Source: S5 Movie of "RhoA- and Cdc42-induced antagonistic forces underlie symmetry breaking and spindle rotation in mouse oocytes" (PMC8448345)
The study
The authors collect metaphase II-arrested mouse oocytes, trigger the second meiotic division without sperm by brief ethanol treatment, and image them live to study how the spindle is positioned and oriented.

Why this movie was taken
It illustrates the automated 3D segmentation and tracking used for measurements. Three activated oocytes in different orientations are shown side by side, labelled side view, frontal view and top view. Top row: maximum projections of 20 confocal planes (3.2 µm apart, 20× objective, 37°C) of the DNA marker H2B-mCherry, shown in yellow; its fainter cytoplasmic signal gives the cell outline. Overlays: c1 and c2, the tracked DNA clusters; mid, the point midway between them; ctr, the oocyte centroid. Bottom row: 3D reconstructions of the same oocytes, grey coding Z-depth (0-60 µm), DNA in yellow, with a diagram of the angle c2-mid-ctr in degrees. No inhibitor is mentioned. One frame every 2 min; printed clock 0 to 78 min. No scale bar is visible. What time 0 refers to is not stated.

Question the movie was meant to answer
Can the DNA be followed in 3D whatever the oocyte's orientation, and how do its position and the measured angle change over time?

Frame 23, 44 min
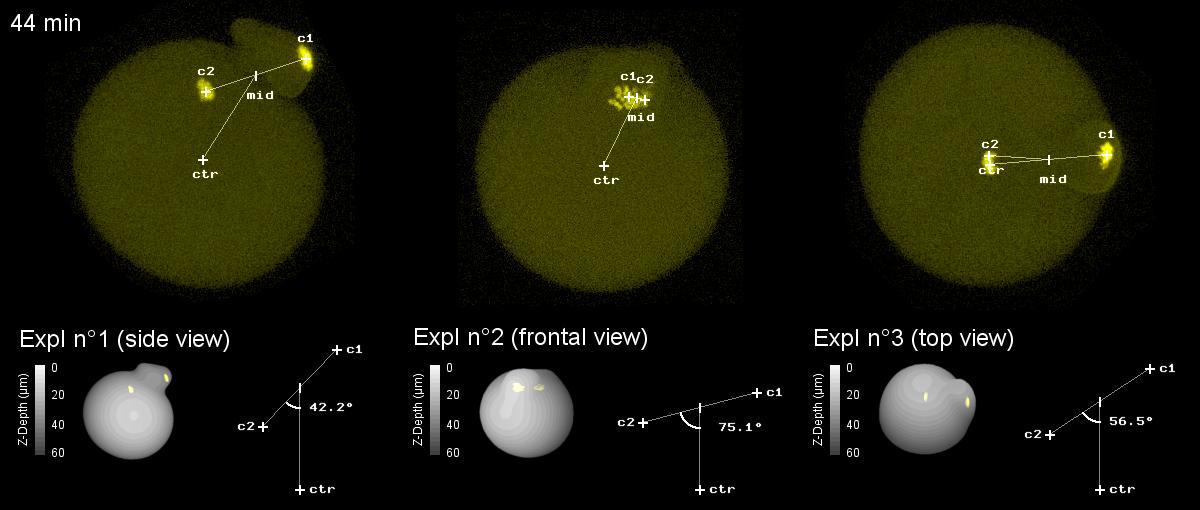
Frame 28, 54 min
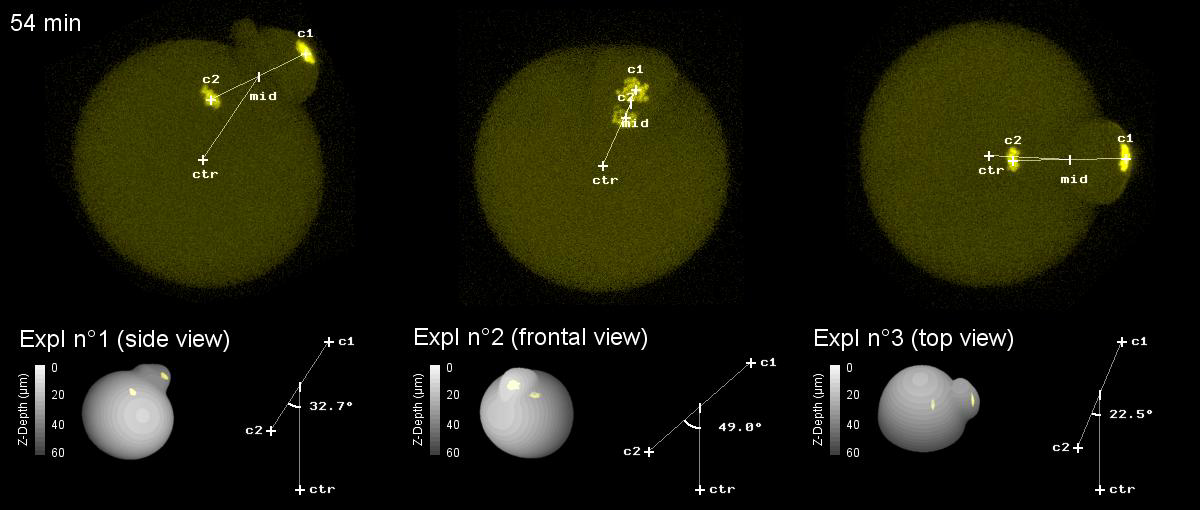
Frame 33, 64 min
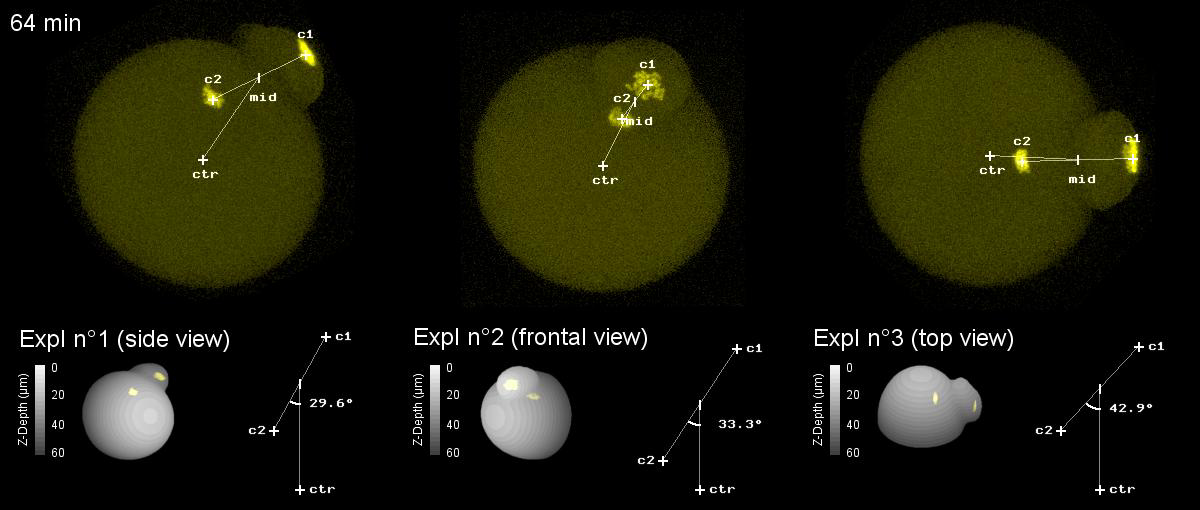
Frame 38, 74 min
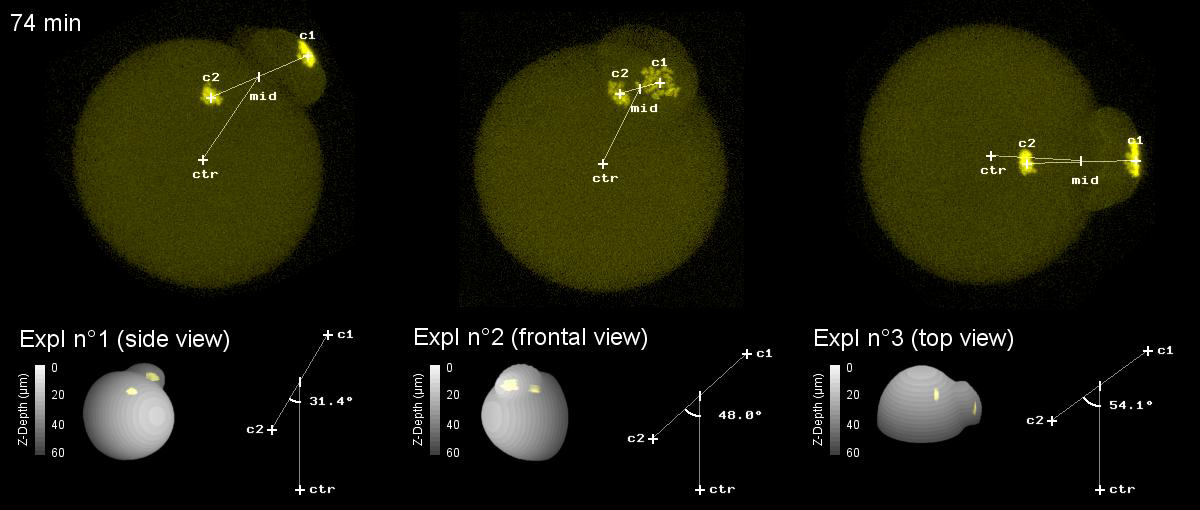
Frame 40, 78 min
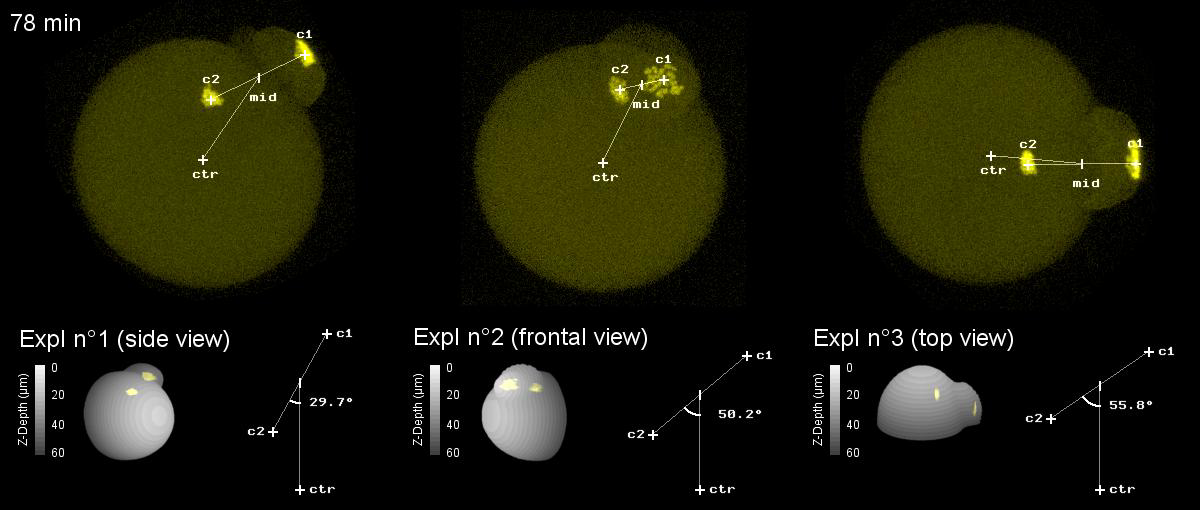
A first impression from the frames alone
The DNA axis rotates back after sorting, led by the egg-retained set. Frames: oocyte 3 climbs from 22.5° to 55.8° and oocyte 2 from 33.3° to 50.2°, both decelerating, while c1 stays in its bud. The diagrams show c2 moving outward, away from ctr, and in oocyte 2 c2 comes to lie almost beside c1. The usual account ends with the axis perpendicular to the cortex, and the background mentions no reversal. Inference: once furrow-linked inward push relaxes, c2 chromatin may be drawn back to the cortex by Ran-dependent actin flow, or the midzone may bend or hinge at the neck. Return to a subcortical site could set where the female pronucleus forms.

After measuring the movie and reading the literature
Egg's chromosomes swing back outward after polar-body budding
In two of three tracked mouse eggs, after the dividing chromosomes turned to push one set into the polar body, the axis swung partly back: the set kept in the egg moved 7-11 µm outward while the discarded set slid sideways, for a reason these movies do not settle.

First, what speaks against a broad claim. The back-rotation is seen in 2 of 3 oocytes of one movie. The authors' mean control angle (n = 70) keeps falling to about 31° at 120 min (Fig 2F), so this is not the average behaviour. The tests that would give the cause, a ring or membrane marker in these oocytes and blocking closure after rotation, do not exist in these files.

After activation the mouse egg turns its second meiotic spindle so that one chromatid set (c1) enters the polar body. In oocytes 2 and 3 the axis then turns partly back: 33.3 to 50.2° and 22.5 to 55.8°. Reconstructed in 3D, the retained set (c2) moves from 12.9 to 19.9 and 13.0 to 23.7 µm from the centre, at nearly constant spindle length. Removing the bud from the reference and shifting the centre in depth by up to 6 µm leaves rises of 22-30°, and the axis itself turns 17° and 35°. The reader's refutation test therefore does not refute it. One detail is wrong: c1 slides tangentially about as far as c2 rises. Oocyte 1 shows only a transient.

Outward recoil of c2 alone is seen in 3 of 5 other evaluable untreated oocytes: S1, S8 (about 3 µm each) and S6 early (about 8 µm). It is absent in S2 and, by eye, in the S10 control. S6 early recoils without the projected angle turning back, so recoil and back-rotation are not the same thing.

The cause is inferred. I lean towards late closure of a one-sided furrow: in S8 c2 turns as the open side of the bud seals, and S1 Fig shows flow from the closing side. But in oocyte 3 the bud base widened from 26.2 to 30.8 µm during the swing, which fits a bud settling back on the egg at least as well. The reader's actin pull is supported by nocodazole-detached clusters (Fig 5). Against it, cortical actin over c2 is lowest at that moment in one cell (Fig 4C). None is established.

The paper describes one-way rotation with a monotonic fit, though Figs 4C and 7E carry small late upturns. The nearest other paper I opened describes closing bilateral furrows but no return in the passages read. What is new is the explicit size and geometry of a late return in a minority-sized sample.

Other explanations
1) Bud settling or flattening back on the egg, with the midzone as a link, about 30%. For: the base of the bud widens in oocyte 3 as the swing proceeds, buds visibly shift, and c1 and c2 swing together. Against: in S6 early c2 recoils about 8 µm while the projected angle stays 12-18°. Oocyte 1's bud base also widens (23.9 to 27.3 µm) without any swing. Untested: no zona or membrane marker.

2) Ran/Cdc42 actin pull on c2 (first reader's mechanism), about 20%. For: clusters detached by low-dose nocodazole return to the protrusion, d_in falling from about 13 to 7 µm in the shown cell; 8 detached cells versus 70 controls at the end of division (Fig 5B, 5C). Against: in one cell (Fig 4C) actin over the retained set is at its minimum when d_in turns down, and c1 slides as far as c2. The one Cdc42T17N small-polar-body cell in S10 appears to move c2 slightly outward at the end, by eye only; my automatic segmentation of S10 failed, so this test is inconclusive.

3) Measurement artefact as main cause, about 5%. In-plane centroid shift about 2 µm; the effect survives bud removal and 0-6 µm depth offsets. A larger drift in depth is not excluded for c2 depth, but would not turn the axis.

4) Midzone bending or hinge, about 5%. Bending seen in S2, with no recoil there.

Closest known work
Nearest: PMC8448345 (opened; the source). Same movie and angle, late closure flow, and small late upturns in Figs 4C and 7E. What is left as new: the explicit return in 2 of 3 oocytes, its size (17-35° axis turn, 7-11 µm outward) and c1's matching slide.

PMC3179692 (opened, passages): a one-sided furrow rotates the spindle, then bilateral furrows pinch off the body. Same closure step; no return of chromosomes or axis in the passages read.

PMC7864974 (opened, passages): the female pronucleus forms 23.7 ± 2.7 µm from the cell centre in fertilised eggs, close to c2's 19.9-23.7 µm here; the movement before it forms was not in the passages read.

PMC6168559 (not opened, abstract opening only): post-anaphase-onset spindle migration in mouse oocytes.

Wang and colleagues' hydrodynamic-force work, cited by the source, was not found in the searchable set and is untested.

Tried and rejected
Reference-point artefact: rejected with bud-free centres, depth offsets and axis turn. Cell flattening in the 3D models: inferred camera tilt. Spindle shortening: not in oocyte 3; minor in oocyte 2. 'c1 stationary': rejected. Bud-base narrowing as proof of ring closure: came out against. Automatic tracking of S10: failed, picked up labels and background, discarded. S8 body fits unreliable and early DNA picks wrong, so raw c2 pixels used. Depths from dot products disagreed with depths from lengths in oocyte 2, lengths used.

